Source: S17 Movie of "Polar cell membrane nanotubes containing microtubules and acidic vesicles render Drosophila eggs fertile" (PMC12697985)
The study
The authors study how the micropyle, the sperm entry channel of the Drosophila eggshell, forms during late oogenesis. They look at the polar cells, two specialised follicle cells at the centre of the border cell cluster, which extend a thin protrusion, and use genetics and live imaging to test what is needed for the protrusion and the channel.

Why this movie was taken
It is one of two control movies (upd-Gal4; UAS dicer II/UAS LAMP1-GFP), for comparison with egg chambers in which JNK signalling is reduced in the polar cells. It shows a live, cultured late stage 13 egg chamber. LAMP1-GFP (green), a lysosome marker, is expressed only in the polar cells; other cells are unlabelled. Single panel, one colour, confocal; the methods give 100x magnification. Scale bar 20 µm. Timing is unsure: the methods give one image every 1.5 min and the caption about 1 h in total, but the file has 20 frames and no printed clock.

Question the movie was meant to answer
Where is the LAMP1-GFP signal in the polar cells and their protrusion, and does its position change over time?

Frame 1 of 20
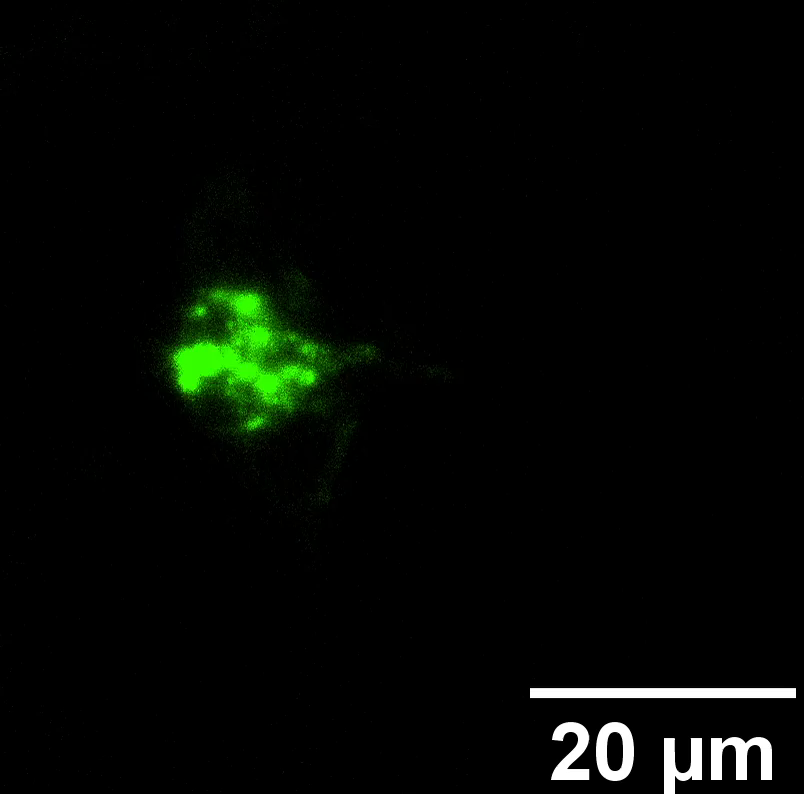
The two polar cells hold most of their lysosomes in their cell bodies, with only a little LAMP1-GFP reaching the thin process they send out. Normally, these cells sit at the centre of the migrated border cell cluster, at the anterior of the oocyte. Late in oogenesis, the follicle cells around them secrete the eggshell, and the polar cell protrusion is thought to act as a mould that keeps the sperm channel open through the micropyle. The protrusion would presumably have to be withdrawn or removed later to leave a passage, and lysosomes could supply the degradative machinery. This control asks where the lysosomes lie and whether they move when JNK signalling is intact.

At this late stage 13 moment, large LAMP1-positive bodies crowd the cell bodies, some merged into a saturated mass on the side away from the protrusion; these are probably clustered lysosomes too close to resolve. Two rounded dark gaps flank this mass, one on each side, as nuclei of the two cells would, though large unlabelled vacuoles could look the same. The protrusion tapers away for nearly 10 µm with weak, interrupted signal, suggesting sparse LAMP1 or a process leaving the focal plane. A faint haze borders the cell bodies, and a second faint strand angles away from near the protrusion's base; both are more likely background from neighbouring cells or eggshell than a second polar cell process. The border cells and oocyte cannot otherwise be made out.

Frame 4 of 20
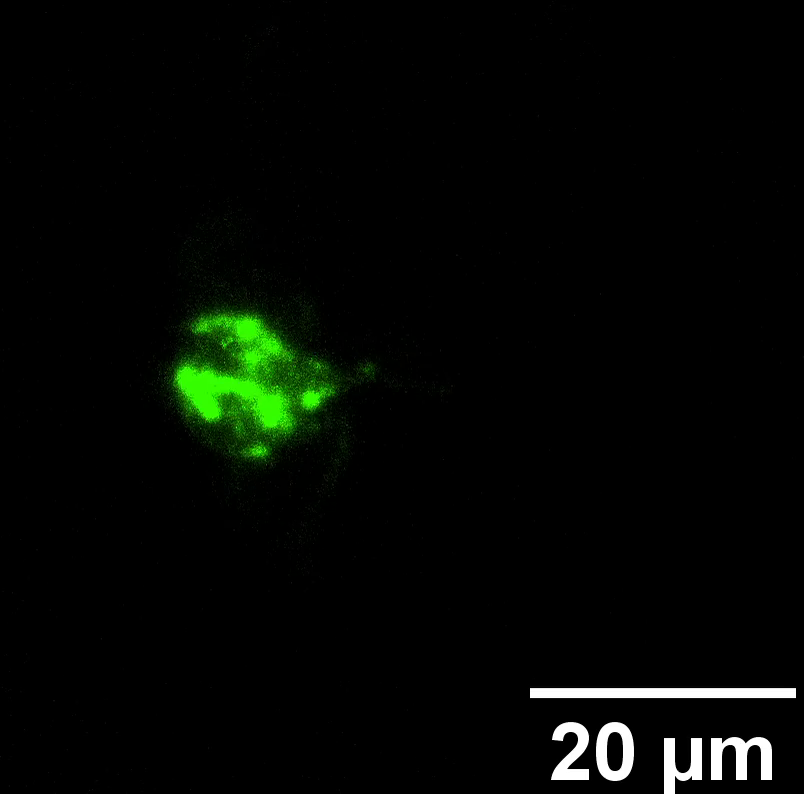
The polar cells are rearranging lysosomes within their cell bodies, with no clear transfer into the protrusion so far. The LAMP1 mass on the side away from the protrusion, first linked to the front bodies by a chain of smaller ones, draws apart from them and then rejoins them as a thick, bent band. Lysosomes are probably being moved along the cytoskeleton and touching or fusing, though bodies shifting into the optical section could look the same. Just behind the base, two small bodies gave way to one larger one, which also fits fusion without proving it.

The lysosomes continue to skirt the two rounded gaps, which makes nuclei or large unlabelled vacuoles more likely than empty cytoplasm. The protrusion keeps one weak spot near its base while its distal signal fades. The side strand dims too, and the whole group shifts by 1 to 2 µm, so a focus change is likelier than retraction.

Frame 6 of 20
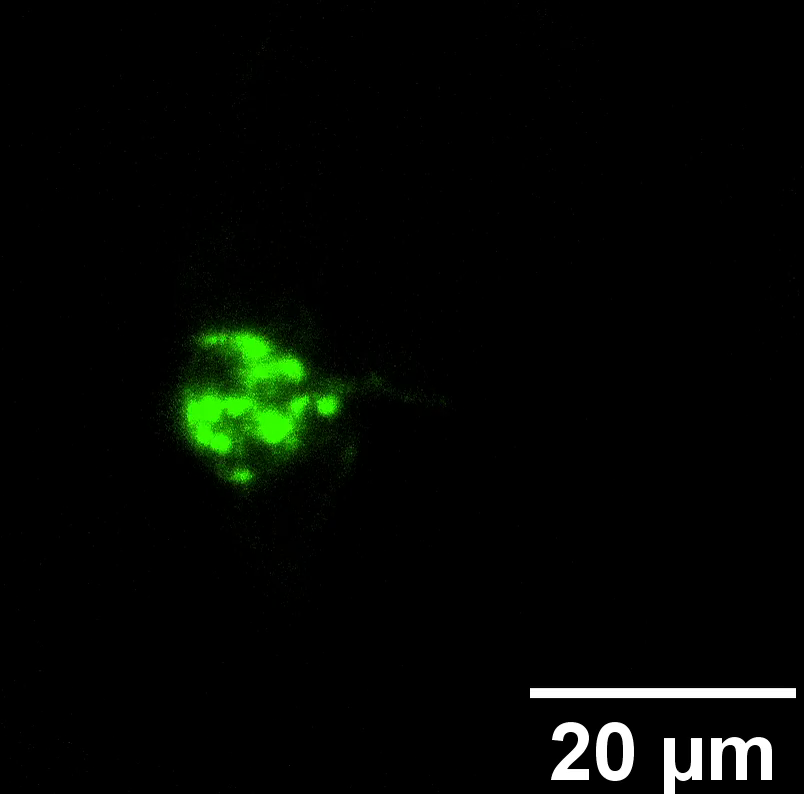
The polar cells keep reshuffling their lysosomes, but the LAMP1 bodies are still in the cell bodies and have not entered the protrusion. The band that bridged the rear mass and the bodies near the protrusion base came apart within one frame. A shorter arm then re-formed from the rear, without clearly rejoining the large front body. Such quick joining and parting suggests separate lysosomes touching and sliding past each other, so the band probably did not mark stable fusion, although movement through the optical section remains possible.

An elongated body now lies between the large front body and the round one at the protrusion base. It could be a lysosome heading toward the base or one entering focus. The round body stays about 4 µm short of the protrusion's weak spot.

The protrusion's distal signal returns at about its earlier length, supporting a focus change rather than retraction. The large rear gap also persists, as expected for a nucleus or a stable vacuole.

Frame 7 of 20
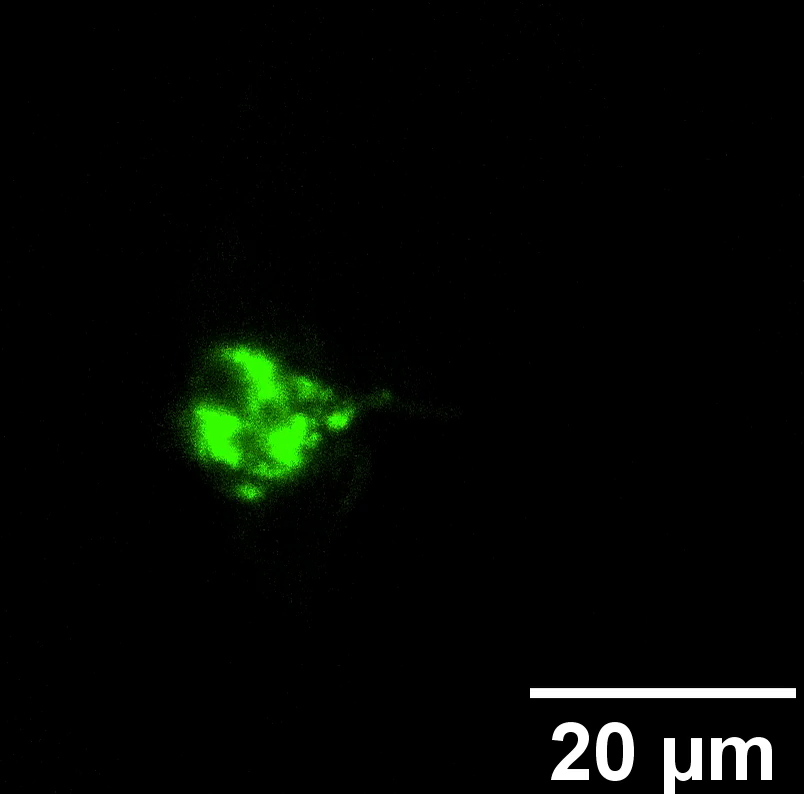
The polar cells are still regrouping lysosomes within their cell bodies, and the protrusion gains no clear LAMP1-positive body. The short arm from the rear mass is gone, and that mass is now compact again, as expected if lysosomes repeatedly cluster and separate rather than fuse for good. The elongated body suggested earlier to be heading for the protrusion base now abuts or overlaps the large front body, which weakens that reading.

On the other flank, a bright body gives way to smaller, dimmer ones strung toward the base. The large lysosome may have split or moved out of focus, with small ones appearing in its place. The round body at the base stretches slightly toward the protrusion, perhaps being pulled along the cytoskeleton, but its centre remains about 4 µm from the weak spot. Cell bodies and protrusion shift together by roughly 1.5 µm, so this is drift, not lysosome transport, and the protrusion shows no retraction.

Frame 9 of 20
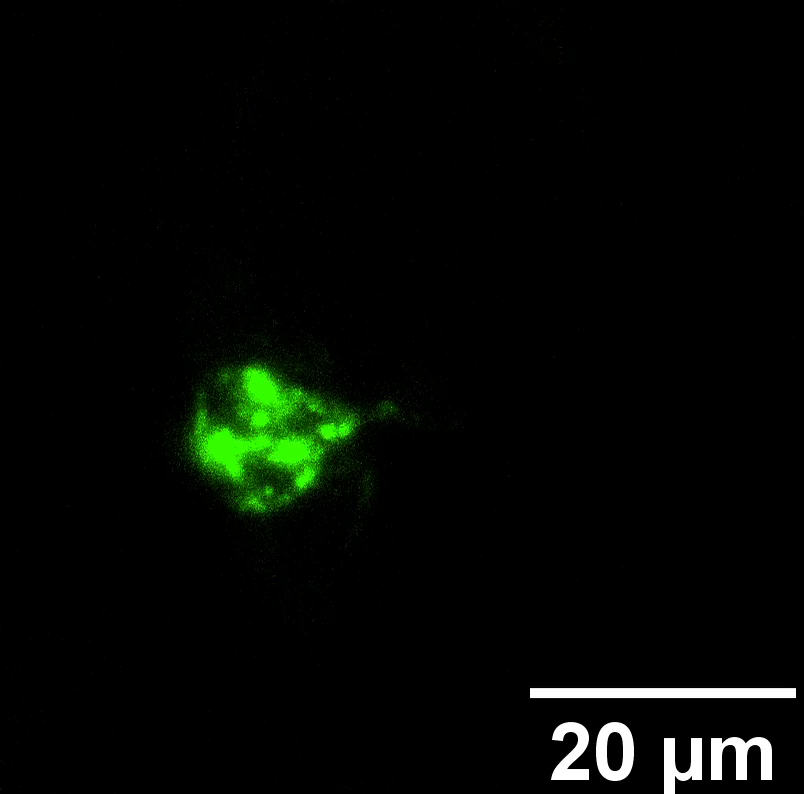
The polar cells are still exchanging lysosome contacts within their cell bodies, and none has clearly been delivered to the protrusion. The large front body first touches or overlaps the body at the protrusion base, then separates from it, leaving two small LAMP1-positive bodies side by side at the base. Brief contact followed by fission would explain this, as would two neighbours becoming resolved as they shift through focus. The leading one sits slightly closer to the protrusion's weak spot, a little over 3 µm away, too small a change to call transport. Meanwhile the rear mass reconnects to the front body through a new bridge, again pointing to reversible contacts.

The gap on the other side of the rear mass, present since the start but partly crowded over in between, is again clearly ringed by lysosomes beside this bridge. With the persistent rear gap, it could mark the second polar cell's nucleus, though a vacuole is equally possible. The protrusion keeps its weak spot while its distal signal fades, as it did before without lasting loss, so this is not evidence of retraction.

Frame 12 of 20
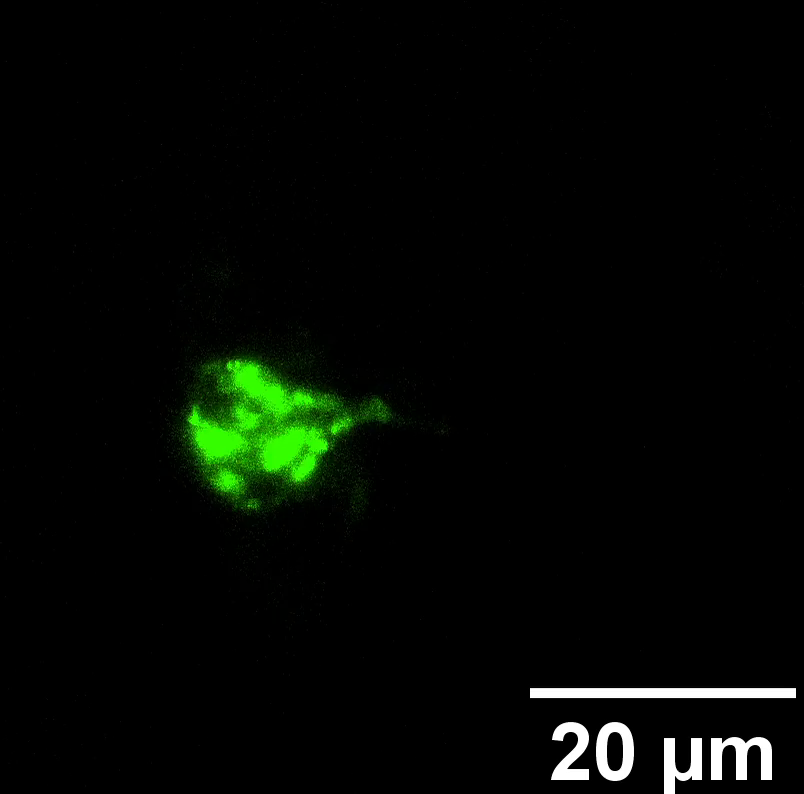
The polar cells now carry more LAMP1 at the root of the protrusion, the first sustained hint of lysosomal membrane entering it. The proximal spot's signal about doubles over three frames and spreads into a small arch, and a continuous, dimmer signal now links it to the cell bodies. Meanwhile, the large lysosomal body on the flank stretches toward the base, while the pair at the base shrinks to a smaller, elongated body pointing into the process. Small vesicles moving along the cytoskeleton could explain this, but no bright body is seen crossing, and the base coming into better focus remains possible. Beyond the spot, the protrusion stays almost unlabelled, so any entry is proximal.

Deeper in the cell bodies, the bridge between the rear mass and the front body disappears again, supporting reversible contact. The front body thickens and gathers neighbours on the protrusion side, probably by clustering or fusion. Lysosomes crowd the edge of the second gap and narrow it, but both gaps stay where they were relative to the protrusion, as expected of two nuclei.

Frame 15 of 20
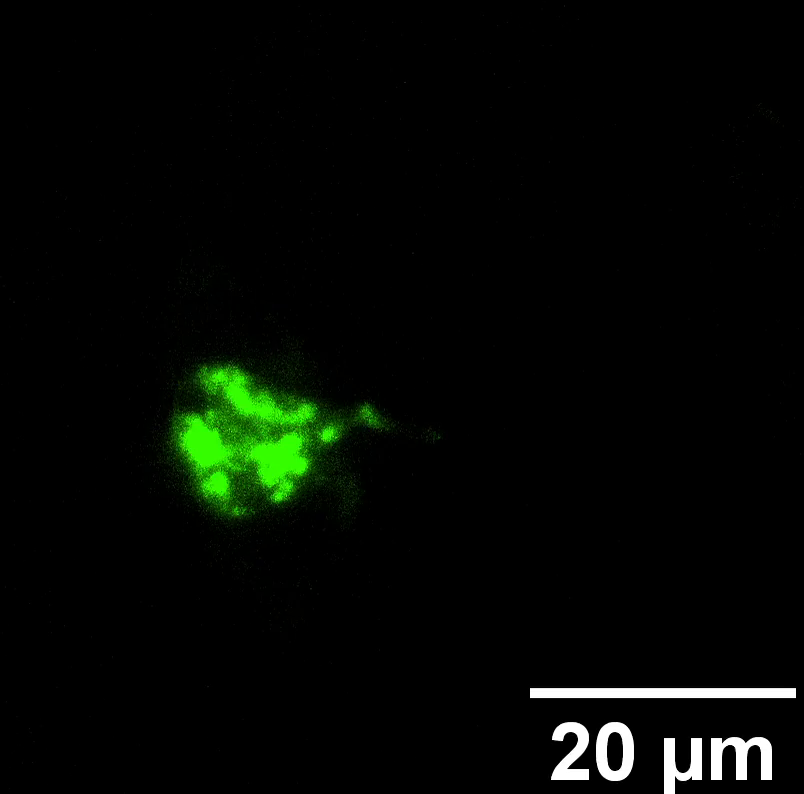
The polar cells keep gaining LAMP1 signal in the proximal protrusion, although no bright lysosome is seen travelling along it. The protrusion's spot brightens further, now more than twice its strength at the start, and draws into a compact body, while its distance from the faint distal tip barely changes. The dim signal linking it to the cell bodies thins again. Small carriers arriving between frames could feed the spot, as could lysosomal membrane gathering there from the link; a better-focused resident lysosome is the other reading.

At the root, a small LAMP1 body near the front body's leading edge appears to move forward, and a brighter round body then sits about 1.5 µm closer to the spot over two frames. That would fit short cytoskeletal transport, but the older elongated body there could instead have rounded up and brightened, and the new one still stops a little over 3 µm short.

Within the cell bodies, flank lysosomes line up into a near-continuous chain toward the root, and the front body joins its elongated neighbour into a lobed cluster, through contact or fusion. The rear mass briefly spreads and compacts again. The protrusion does not visibly retract.

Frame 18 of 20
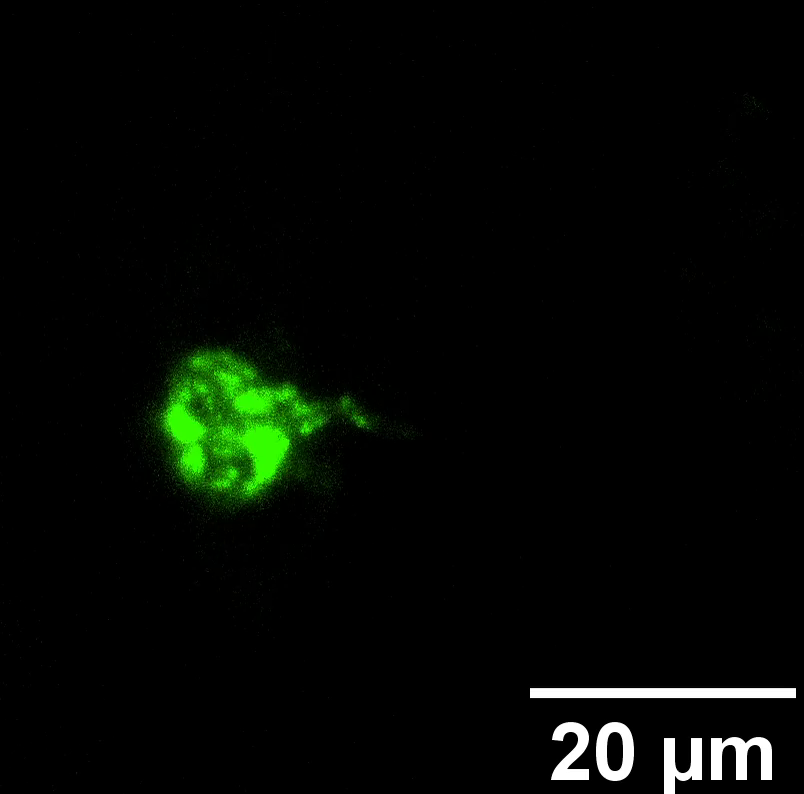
The polar cells now show the protrusion's LAMP1 spot drawing out along the process: it splits into two small bodies whose separation grows from about 1 to nearly 2 µm. Neighbouring vesicles moving apart would do this, as would one lysosome stretching and dividing. The spot keeps its raised brightness, and the faint signal beyond it strengthens slightly, without clear retraction.

At the root, the bright body did not visibly go on into the process. It first gives way to a body pressed against the front cluster, over 4 µm from the protrusion's spot, so the lysosome either moved back or left focus. This weakens the short outward transport suggested earlier. By the end, several smaller, dimmer bodies fill the root and reach within about 3 µm of the spot, through fission, local delivery or a new focal plane.

In the cell bodies, the front cluster briefly arches around the second gap, then compacts into a wedge, while the flank chain breaks into separate bodies. Small lysosomes now fill the rear gap that had persisted since the start. A nucleus would not fill in this way, so if the gap was one, the optical section has moved to another depth, and focus must account for some of these rapid reversals alongside transient contacts.

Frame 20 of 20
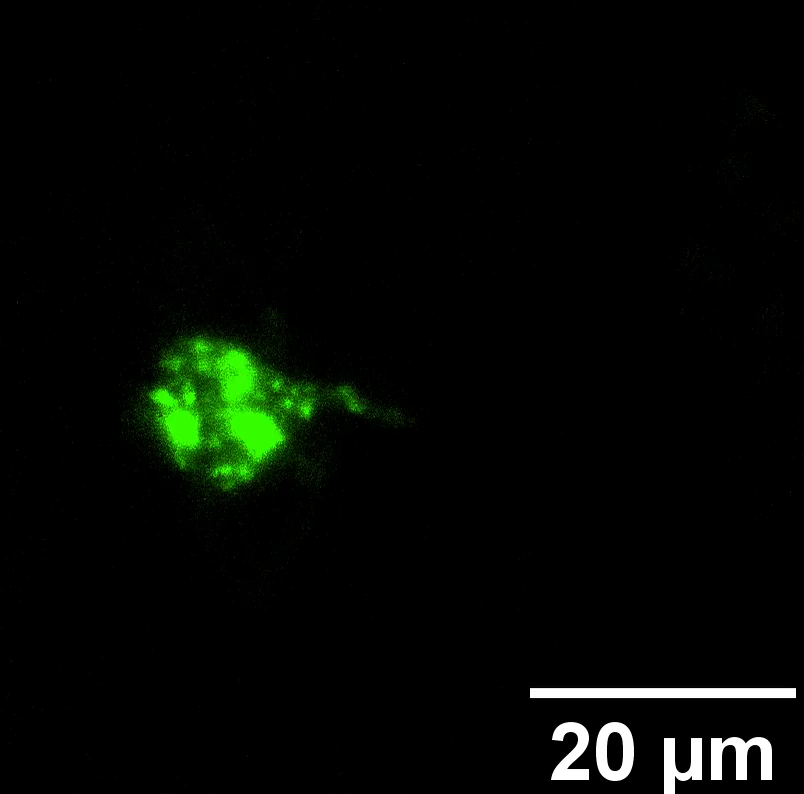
The polar cells end the movie with LAMP1 signal extending well beyond the proximal spot: the faint distal part of the protrusion roughly doubles in brightness in one frame and stays so to the end. Lysosomal membrane may have spread outward from the spot, but so sudden a rise could also mean that the distal process came into the optical section. The spot itself hardly brightens, and its two small bodies remain distinguishable within one short streak. The distal signal still ends about 5 µm beyond the spot, again arguing against retraction.

Their largest lysosomes are still in the cell bodies. On the flank, the bright body beside the root gives way to a lobed cluster, then to one larger body farther from the root. Neighbours probably gathered or fused there, although a deeper lysosome may have come into focus. The front cluster loses its trailing arm and rounds up, as in earlier contact cycles. At the root, the crowd resolves into a few separate puncta, the nearest about 3 µm from the spot, so the approach seen earlier did not continue.

Over the whole control recording, the bulk of the lysosomes stays in the cell bodies, while LAMP1 signal in the protrusion rises about threefold, first near the base and then farther out. That order fits slow filling of the process, but no single lysosome was followed along it and one optical plane cannot exclude a focus change. The JNK effect needs the comparison movies.

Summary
The two polar cells keep their LAMP1-positive lysosomes mainly in the cell bodies and rearrange them within single frame intervals, while LAMP1 signal in their thin protrusion, thought to mould the sperm channel, rises about threefold. The record spans about 28 min at 1.5 min per frame, or about 1 h by the caption.

In frames 1 to 9 (0 to 12 min at the shorter interval), the rear mass and front bodies join, part and rejoin, probably through reversible contacts, and the protrusion holds one weak spot. In frames 9 to 14 (12 to about 20 min), this proximal spot brightens and stays bright, with a dim link to the cell bodies that comes and goes. In frames 16 to 18, it draws out into two small bodies up to nearly 2 µm apart. In frames 19 and 20 (from about 27 min), the process beyond it roughly doubles in brightness. No bright lysosome is seen passing along the process, and the largest stay in the cell bodies. The distal signal ends about 1 µm nearer the spot than at the start. In the paired transmitted-light version of this recording (S16), the tip stays within about 1 µm of its place in the surrounding tissue, while the spot moves about 1.5 µm forward with the cell bodies, so retraction is not shown.

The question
LAMP1-GFP is concentrated in the polar cell bodies throughout, with a lesser share in the protrusion. Its position does change: lysosomes shuffle within the cell bodies, small bodies come and go at the root, and the protrusion gains signal first near its base (frames 9 to 14) and later beyond (frames 19 and 20). This fits net entry of lysosomal membrane. It is not proof of transport, because no lysosome was followed through the neck and the optical section probably shifted: one long-lasting rear gap, perhaps a nucleus, fills in by frame 18. Bleaching does not explain the trend, since signal rises. This control alone cannot test JNK; in one JNK-reduced comparison movie (S18), the protrusion shows only a faint taper that dims, but focus varies there too.

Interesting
1. The spot brightens about threefold while visible bodies at the root stop about 3 µm short. Small carriers unresolved at this frame rate may feed it, or the narrow neck may hold back large lysosomes. Confidence is low to moderate. Fast volume imaging with photoconvertible LAMP1 and a membrane marker, plus microtubule or actin labels, would separate delivery from focus.

2. Lysosome clusters form and dissolve between consecutive frames, suggesting brief contacts more than lasting fusion. In mammalian cells, late endosomes and lysosomes can exchange contents in kiss-and-run events and then separate (PMC8186482). I am moderately confident about the rearrangement, but not its mechanism. Lumenal dye mixing, faster imaging, and blocking fusion (HOPS complex) or microtubule motors would separate the explanations.

3. The rear lysosome mass is larger than the front body in frames 5 and 7, but smaller from frame 18 on. Lysosomes may be polarising toward the protrusion before its removal. Confidence is low, because contacts and focus could do this. Unsaturated volumes with membrane and nuclear markers would test it, with an acidity or cathepsin reporter showing whether these lysosomes are degradative.

